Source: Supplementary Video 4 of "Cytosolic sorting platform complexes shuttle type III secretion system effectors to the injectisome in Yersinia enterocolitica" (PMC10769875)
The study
The authors use proximity labelling and single-particle tracking in live Yersinia enterocolitica to ask whether, and where, cytosolic components of the injectisome (the machine that injects effector proteins into host cells) interact with effectors.

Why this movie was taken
It is an example excerpt of the single-molecule recordings used for tracking. Live wild-type bacteria, kept in non-secreting conditions (5 mM calcium), make SctQ fused to PAmCherry from its native gene. PAmCherry is photoactivatable: 405 nm pulses every 10th frame switch molecules on, and continuous 561 nm light excites them, so bright spots report activated PAmCherry-SctQ. One greyscale panel, contrast adjusted, 8-bit. Yellow outlines are probably the cell shapes drawn from a bright-light image; the caption does not say. Exposure 15 ms per frame; full recordings are 20,000 frames. The file seems to show each frame twice. No clock or scale bar; camera pixel 129 nm, if the file was not rescaled. Imaged at 25 °C.

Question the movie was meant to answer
Where in the bacteria do single SctQ molecules appear, and how do they move from frame to frame?

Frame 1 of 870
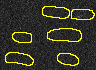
These six rod-shaped *Yersinia enterocolitica* cells build injectisomes, needle-bearing export machines spanning both membranes. SctQ works on the cytosolic side: it makes the pods of the sorting platform, which in the related *Shigella* machine SctK anchors at the membrane and SctL links to the ATPase SctN (PMC13160099). Earlier work implicates this platform in receiving chaperone-bound effectors and handing them to the export gate. SctQ also exists as a freely moving cytosolic pool that exchanges with the docked pods (PMC4295842), so it could meet effectors away from the machine. At 5 mM calcium, injectisomes are known to assemble but hold back effector export.

The experiment asks how individual SctQ molecules divide between these states. A docked molecule should stay as a compact spot at the cell envelope. Cytosolic SctQ diffuses at about 2.4 µm²/s in non-secreting *Yersinia* (PMC5490264), so it should shift by some 0.3–0.4 µm in 15 ms, blurring its signal. Molecules in larger complexes should move more slowly.

At this moment SctQ shows only in the right-hand cell of the neighbouring pair, as a faint haze near mid-cell that still stands above noise and is probably a moving molecule. The other five cells look dark. That does not mean SctQ is absent: most copies probably carry PAmCherry that is not yet activated or is already bleached.

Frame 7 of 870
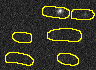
In the left cell of the neighbouring pair, a very bright signal has appeared between one exposure and the next. That abruptness fits photoactivation of PAmCherry-SctQ, or recovery from a dark state, rather than SctQ synthesis or slow recruitment. It lies just inside one long side, toward the pole facing its neighbour, where an injectisome could hold SctQ. A single ordinary molecule is not a safe reading, though: the flash gives at least three times as much light as the neighbour's signal and is broad, so several molecules lit together, or light unrelated to PAmCherry, could explain it. A single appearance cannot establish docking; it needs to stay put.

The neighbour's haze is now clearer and behaves like real SctQ. It shifted from near the middle toward the far pole, then slightly back, in steps of up to about a fifth of the cell length, some 0.6 µm. This favours one fast cytosolic molecule smeared by diffusion. The other four cells show no clear SctQ.

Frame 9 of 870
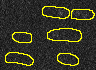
In the left cell of the neighbouring pair, the bright flash has gone after a single 15 ms exposure. Diffusion alone would only spread its light through the cell, yet little remains, so its source most likely bleached or blinked off. Any SctQ protein itself need not have left. What is left is a weak patch about as bright as the SctQ signals next door, lying some 0.3 µm closer to the cell's midline. A bound molecule should fade in place, so the patch does not support docking; it could be a separate, ordinary SctQ molecule that the flash had hidden.

In the neighbour, SctQ now gives two patches almost a third of the cell length apart, one toward the partner and one beyond mid-cell. Two active molecules would explain this most simply, although one fast molecule could smear between them.

The large cell has gained a weak patch in the half near one pole, a little above noise, probably its first visible mobile SctQ.

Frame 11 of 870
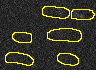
The right cell of the neighbouring pair still holds active PAmCherry-SctQ that has not settled. Its light again gathers at two places, one a little short of mid-cell toward one long side and the other nearer the partner, about 0.6 µm apart, while the patch beyond mid-cell has gone. Two moving molecules explain two successive paired sightings best, though a single molecule moving during the exposure could leave a similar uneven haze. Neither place matches the last one, as expected for cytosolic SctQ rather than protein held at an injectisome.

In the left cell, a fainter, more scattered glow lingers near the earlier patch. It fits a dim or blurred mobile molecule that was separate from the one-exposure flash.

The large cell's patch has faded, which bleaching, blinking or faster diffusion could each explain. The other cells show no clear SctQ.

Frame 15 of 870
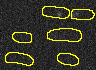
The left cell of the neighbouring pair still contains fluorescent SctQ. Its signal faded to a weak patch, then brightened into a short slanted streak toward the long side opposite the earlier flash, still in the half facing its partner. One mobile molecule that blurs and sometimes blinks would explain it, but a newly activated second molecule would too. The streak suggests motion during the exposure, rather than steady docking at an injectisome.

In the neighbour, SctQ has moved from just short of mid-cell toward the facing pole over two exposures, and its light still splits into two patches about half a micrometre apart. One now lies close to the pole itself, the other slightly inward. This is the fourth exposure in a row with paired signals, so two active molecules are now the better reading. The patch at the pole sits where an injectisome could hold SctQ, but it has been seen there only once. The large cell shows at most a faint patch in the same half as before; the other three show no clear SctQ.

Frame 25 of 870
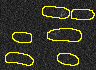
In the left cell of the neighbouring pair, one SctQ may have just been captured. After fading and a brief compact sighting near the midline, a compact spot appeared beside the long side, toward the facing pole, and has been in the same place to within about 0.1 µm in three successive exposures. Free SctQ should shift by several times that between exposures, so an injectisome could be holding it, though about 45 ms is too short to be sure. In the middle of these exposures a second patch lay about a fifth of the cell length away and was then lost, as a separate mobile molecule would be. A ragged glow still surrounds the spot.

In the neighbour, SctQ lingered near the facing pole for several exposures, shifting each time, before fading out. Slow movement in a complex is possible, but it ended by bleaching, blinking or faster diffusion, which cannot be separated here.

The large cell now clearly shows SctQ too: a weak patch beside one pole shifted inward by about a tenth of the cell length and broadened, as a cytosolic molecule would.

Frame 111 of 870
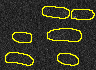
In the left cell of the neighbouring pair, SctQ was almost certainly docked. The compact spot beside one long side stayed within about 40 nm of one place in nearly every exposure from its first sighting until just before now, about 0.6 s. Free SctQ should have wandered over a micrometre. An injectisome is the likely anchor. Brief elongation toward the midline could be a second SctQ passing or bound in the same machine.

That spot has now gone, while weaker light has shifted up to about half a micrometre toward the facing pole. Release would look like this, but so would bleaching beside another mobile molecule, which is likelier because docked SctQ exchanges with a half-time of about two minutes in non-secreting cells (PMC4295842).

The neighbour first showed two SctQ signals roaming at once, went dark for about 0.3 s, and now holds a compact spot at the corner of its facing pole, fixed for six exposures (90 ms): a second docking candidate. The large cell's SctQ kept moving within one half throughout, supporting a mobile pool. The curved cell gave a few faint, broad hazes and one brief spot, probably its first mobile SctQ.

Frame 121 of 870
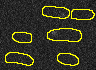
The large cell's SctQ still behaves like a mobile cytosolic protein, but one that stayed in the same end of the cell over about five exposures (75 ms). Its broad haze gathered into weak spots toward one long side, almost disappeared, then returned as a patch that brightened near the pole's opposite shoulder, about a fifth of the cell length away. One wandering molecule would explain this, but the near-dark gap means the returning signal could be a different, newly activated molecule.

In the left cell of the pair, SctQ lingers within about a third of a micrometre of the former docked spot, but its place now varies from sighting to sighting and it has not settled back there. That fits a released or second molecule moving near the envelope, without showing re-docking.

The neighbour's corner spot stayed in place for two more exposures, making eight in a row (0.12 s) within about 30 nm, then vanished abruptly. Holding still that long supports docking, perhaps at an injectisome in the pole, and the sudden loss fits bleaching or blinking better than gradual movement away. The other three cells show no clear SctQ.

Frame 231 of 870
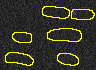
Mobile SctQ is the main story here. In the left cell of the pair, SctQ shifted through the half facing its partner for about 0.55 s: it appeared in turn near one long side, near the midline and closer to mid-cell, with dark gaps, and never held one place as the earlier docked spot did. One molecule that blinks, or several activated in turn, would explain it. It has since gone dark.

The large cell's SctQ stayed active at one end for nearly 0.5 s. Its signal brightened at the pole's shoulder, weakened while shifting inward, returned beside the pole near the midline, then drifted inward again and faded, most simply through bleaching or blinking. Remaining at one end could mean slower movement in a complex, but sequential activation of different molecules is also possible.

The right cell of the pair shows a faint SctQ haze just inside the facing pole, too broad and brief to call docked. The small cell gave a single faint point near one pole, and nothing lasting. The curved and oval cells show no clear SctQ.

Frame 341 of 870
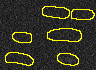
The curved cell now shows SctQ that is clearly mobile. A molecule lit up as a compact spot just inside a long side near mid-cell and stayed there for about three exposures, where an injectisome could briefly have held it. It then crossed most of the cell's width within two exposures, in steps of about 0.4 µm, came back, blinked off for one exposure, and reappeared very bright toward the tapered pole before vanishing, all within about 0.13 s. Later a brief spot near the tapered half and a faint haze back near the first place followed, so further molecules may have been activated.

The large cell's SctQ returned for much of the second half of this interval, now mainly in the opposite end from before. It moved from beside that pole toward mid-cell, split at times into two patches, appeared near the pole again and ended near mid-cell. That spread along the cell is what a cytosolic pool should give.

The right cell of the pair kept a soft SctQ patch at its facing pole for a few exposures, shifting slightly, then faded. The oval cell now shows a weak interior haze, probably its first diffusing SctQ. The pair's left cell shows no clear SctQ.

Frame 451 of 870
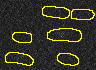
The curved cell now probably holds docked SctQ. A compact spot just inside one long side, slightly toward the tapered pole, kept its place to within about 40 nm in nearly every exposure for 0.43 s, brightening and dimming as a blinking fluorophore would, then was lost. Free SctQ should have wandered over a micrometre in that time, so an injectisome is the likely anchor. Near the end of this period a second, shifting SctQ signal appeared in the blunt half of the same cell, so held and mobile protein were visible together.

The oval cell clearly carries mobile SctQ, so its earlier faint haze was probably real. For about 0.75 s its light moved between the two halves, sometimes by a quarter of the cell length in one exposure, before fading.

The small cell flashed once at one pole, for a single exposure, with several times the light of an ordinary SctQ spot. Like the first flash in the pair, this is hard to read as one PAmCherry molecule.

In the large cell, a faint point reappeared in one place over about 0.14 s, perhaps briefly bound, then a brighter patch shifted away. SctQ has just returned as a small point within a haze.

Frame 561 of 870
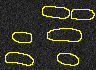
The large cell's SctQ stays mobile for about 0.6 s and probably includes at least two active molecules. Its signal first ran from near mid-cell to one pole and back, then gave a very bright, slightly elongated spot near the midline for one exposure. That spot did not hold: in the next exposures the light shifted by 0.3 µm or more each time, as cytosolic SctQ should. From then on two patches were often visible in the same exposure, one in each half or both within one half, moving apart and together by up to almost half the cell length. One fast molecule cannot easily be in both places so often. Both were then lost, and for roughly the last quarter-second the cell has looked dark, most simply from bleaching or blinking.

In the curved cell, faint light returned several times at its recent docking site over about the first quarter-second, while the rest of the cell stayed dark. A bound SctQ that blinks, or a second copy in the same injectisome, would do this, though each sighting is weak. All six cells are now near background.

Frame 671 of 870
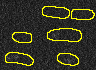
SctQ is visible again in three of the six cells after the near-dark spell, as expected if those cells still held unactivated PAmCherry. About five activation pulses should fall within these roughly 0.8 s, though recovery from blinking could look the same.

In the large cell, two SctQ molecules were visible together for about 0.2 s, a micrometre or more apart. One lay near mid-cell, the other just inside a long side. For the first 0.1 s each usually moved less than 0.15 µm per exposure, much less than free SctQ should, so they may have been briefly bound or part of larger complexes. Both then took longer steps and were lost together within an exposure or two. Later SctQ moved about near the closer pole, where a patch remains.

The curved cell regained mobile SctQ about halfway through and kept it. Signal travelled from the blunt half to the tapered pole, and two patches then moved in opposite halves at once, so at least two molecules are active. Nothing held at its docking site.

The oval cell has carried a weak, diffuse, shifting SctQ haze for the last 0.1 s. The pair and the small cell show none.

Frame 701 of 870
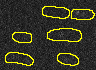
SctQ is now active in four cells, and none holds its place as a docked molecule should. In the right cell of the pair, PAmCherry-SctQ appeared in the far half, reached the half facing its partner within three exposures, and brightened there. It then shifted between mid-cell and the long sides by around 0.5 µm per exposure. Crossing the cell this fast is what free cytosolic protein should do, and two patches in the latest exposure hint at a second molecule.

The large cell's SctQ moved from mid-cell to an elongated patch nearer one pole, on to that pole, and back to nearly the earlier place about 90 ms later, where it stayed for two exposures. Because it travelled in between, the return does not show binding. It has now shifted about a fifth of the cell length toward mid-cell, as continued diffusion or a different molecule would produce.

The curved cell's SctQ wandered within its blunt half and has faded, leaving a faint point in the tapered half. The oval cell's remained diffuse and shifting near the middle.

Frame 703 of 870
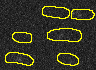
The right cell of the pair probably holds two active SctQ molecules, and neither is settled. Over one exposure (15 ms), its two patches gave way to two others: one near the midline in the half facing its partner, the other at the facing pole itself, about 0.8 µm apart. Each lies within reach of the earlier pair by cytosolic diffusion, and seeing two separate patches twice in a row strengthens the case for a second molecule.

The curved cell's SctQ has brightened from near noise into an uneven haze around mid-cell, about a fifth of the cell length from its earlier faint patch in the blunt half. That is a long step for one molecule, so fresh activation or recovery from blinking is at least as likely as movement.

The large cell's SctQ haze stayed in place without brightening, and the oval cell's weak haze shifted from the middle toward one long side. The small cell shows no clear SctQ.

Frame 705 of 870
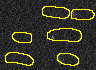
A different SctQ molecule has probably just lit up in the large cell, rather than the earlier one having jumped there. Over one exposure, the haze short of mid-cell sank to near noise while a compact spot appeared about a quarter of the cell length away, near the corner of the closer pole. That step of about 1 µm is long for 15 ms of diffusion, so photoactivation or recovery from blinking fits better. The spot lies just inside the envelope, where an injectisome could hold SctQ, but a short tail toward the long side suggests movement during the exposure. Docking would require it to stay there.

In the right cell of the pair, the patch at the facing pole has stayed within about 0.2 µm of its last place and brightened, while the one near the midline was lost. Brief binding or slow movement is possible, but two exposures are too few to tell. The curved cell's mid-cell signal has already gone, too brief to suggest binding. The oval cell's SctQ haze has moved to one end.

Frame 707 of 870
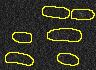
The large cell's newly lit SctQ did not hold its place, so it fails the docking test set in the last note. One exposure (15 ms) later, the compact spot near the pole's corner has gone. Only a faint, uneven haze remains, reaching from there inward over roughly the nearest third of the cell. A mobile cytosolic SctQ could spread its light this way, and the earlier tail already hinted at movement. Bleaching or blinking would also remove the spot, and the haze is barely above noise.

In the right cell of the pair, the patch at the facing pole has given way to a broad haze close to mid-cell, nearly a third of the cell length away. That is a long single step, so one molecule dimming as another brightened is at least as likely as movement. Either way, nothing is held at the envelope. The curved and oval cells show only weak haze.

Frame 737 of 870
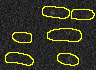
Mobile SctQ dominates this interval of about 0.2 s. In the right cell of the pair, the light moved to the far half, back past mid-cell to the half facing its partner, and finally out toward the far pole again. Ranging over more than half the cell's length with no fixed point is what unbound cytosolic protein should do, and two separate patches in some exposures suggest two molecules.

The large cell's SctQ reappeared beside its nearer pole, moved inward to the other half and faded, leaving only a faint patch.

In the curved cell, SctQ lit up in the blunt half and moved through it over several exposures, brightening into a compact spot just inside the blunt pole before shifting back inward and vanishing. An injectisome could have held it there only for one exposure, because the neighbouring exposures show it 0.3–0.7 µm away.

The left cell of the pair, long dark, has just gained a soft SctQ patch in the half away from its partner, probably a newly activated or recovered molecule. The oval cell's haze gathered near one pole and has now spread to mid-cell, supporting its mobile pool.

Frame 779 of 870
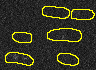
SctQ in the curved cell now includes two active molecules. A bright patch stayed in the blunt half for about five exposures (75 ms), shifting only 0.1–0.3 µm between most of them, then sank to faint haze for roughly 0.2 s. It has now returned within a tenth of the cell length of that place, while a second patch lies about a third of the cell length away, toward the tapered pole. The modest steps could mean slow movement in a complex, but the dark gap allows separate activations.

In the left cell of the pair, the newly lit SctQ kept moving through the half away from its partner for about 0.2 s, then was lost. In the right cell, SctQ brightened compactly near the far pole, blurred inward by the next exposure, and reached the half facing its partner within about 0.1 s. One diffusing molecule could cover that distance.

The large cell's SctQ was clearly mobile: it wandered between mid-cell and the pole farther from its earlier signals for about 0.2 s, faded, and a new point near mid-cell has been seen only once. The oval cell's SctQ was lost, probably through bleaching or blinking.

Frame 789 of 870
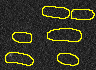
The curved cell now offers another strong candidate for docked SctQ. A compact spot lit up just inside the envelope at the shoulder of the blunt pole and has been there in four successive exposures, keeping its place to within about a pixel and its brightness steady. Holding still is what a bound molecule should do, and an injectisome could be the anchor, though 60 ms is much shorter than for the first candidate and slow movement in a complex remains possible. The earlier blunt-half patch, about a fifth of the cell length away, faded as the spot appeared, so this could be the same molecule captured or another newly activated.

The cell's second SctQ instead shifted toward the tapered pole over several exposures, in steps of up to half a micrometre, then was lost or moved inward, as mobile protein would. Held and free SctQ are therefore visible together in one cell.

In the large cell, the mid-cell point brightened in place for one more exposure before vanishing, so brief binding is plausible. The right cell of the pair shows only weak, shifting haze.

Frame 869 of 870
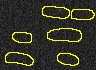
The curved cell's spot at the blunt pole's shoulder is now one of the best cases for docked SctQ. It stayed within about 30 nm of one place in nearly every exposure for some 0.5 s since it lit up, while free SctQ should have wandered over a micrometre. An injectisome is the likely anchor, though a very large, slow complex is not excluded. Its light dropped out for single exposures and came back, as blinking would, and nearly doubled for a few exposures, which a second active SctQ in the same machine could explain. It then vanished within about 0.1 s, more likely by bleaching or blinking than release, because docked SctQ exchanges with a half-time of about two minutes in non-secreting cells (PMC4295842). A second SctQ signal moved in the same cell meanwhile.

Late in the interval, both cells of the pair lit up with SctQ that shifted from exposure to exposure. The right cell's has just gone dark, and the left cell's is now a faint haze in the half facing its partner. The oval cell gave a few brief patches. The large and small cells show no lasting signal. Overall, the excerpt supports a mobile cytosolic pool alongside a few SctQ molecules held in place.

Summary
*Yersinia enterocolitica* builds injectisomes whose cytosolic sorting platform contains SctQ. Earlier work shows that SctQ also forms a diffusing pool that exchanges with docked copies (PMC4295842). Only activated PAmCherry-SctQ is visible here, so dark cells need not lack the protein. With each exposure shown twice, the movie covers about 6.5 s.

In the first 0.2 s, SctQ appeared mainly in the neighbouring pair. From about 0.15 to 0.8 s the pair's left cell held a compact spot beside one long side, and at about 0.8 s its partner held one at a pole corner for 0.12 s. The large cell showed mobile SctQ in repeated episodes, often two signals at once. The curved cell held a spot at about 2.6–3.0 s while the oval cell's SctQ roamed from about 2.5 to 3.3 s. All six cells were near background at about 4.2 s, and by 5.3 s four had SctQ signal again, as continued photoactivation would produce. From about 5.9 s the curved cell held a second spot, at its blunt pole's shoulder, for some 0.5 s. At the end only faint haze remained, in the left cell of the pair. Most losses were probably bleaching or blinking.

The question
The movie answers this well in outline. Single SctQ signals appear throughout the cell interior and sometimes beside the envelope, repeatedly in five of six cells. They move in two ways. Held spots shifted by a median of about 40 nm between exposures: the left cell of the pair (frames 21–105), its partner (101–115), and the curved cell at two sites (349–405 and 783–853). These were probably docked. Elsewhere, when a cell showed one clear spot in successive exposures, it shifted by a median of about 0.36 µm, close to what is expected from the 2.4 µm²/s reported for cytosolic SctQ in non-secreting *Yersinia* (PMC5490264). Dim signals, dark gaps and several active molecules prevent secure linking, so some steps may join different molecules. The excerpt cannot give reliable pool fractions, shows no injectisome marker, and cannot show whether SctQ met effectors.

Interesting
1. The curved cell showed a held spot and a shifting SctQ signal in the same exposures, twice (frames 397–405 and 783–787). Docked and free SctQ therefore probably coexist within one non-secreting cell. I am fairly confident. Tracking SctQ alongside a labelled injectisome membrane-ring protein, and in a mutant lacking that ring, would test it.

2. Two SctQ signals in the large cell moved unusually little for about 0.1 s (frames 583–597), mostly under 0.15 µm per exposure, before taking longer steps. They could have been briefly bound or within a larger cytosolic complex, perhaps with SctL, SctN or effectors, but chance could look the same. Confidence is low. Diffusion coefficients from full recordings could be compared with mutants lacking SctL, SctN or effectors and their chaperones.

3. Two one-exposure flashes, in the left cell of the pair (frame 7) and at a pole of the small cell (frame 423), gave several times the light of ordinary spots. The small cell otherwise showed only one faint point. Several PAmCherry molecules lit together, or light from another source, could explain them, so they are weak evidence for single SctQ. Confidence is low. Looking for such flashes in cells without PAmCherry would separate these.

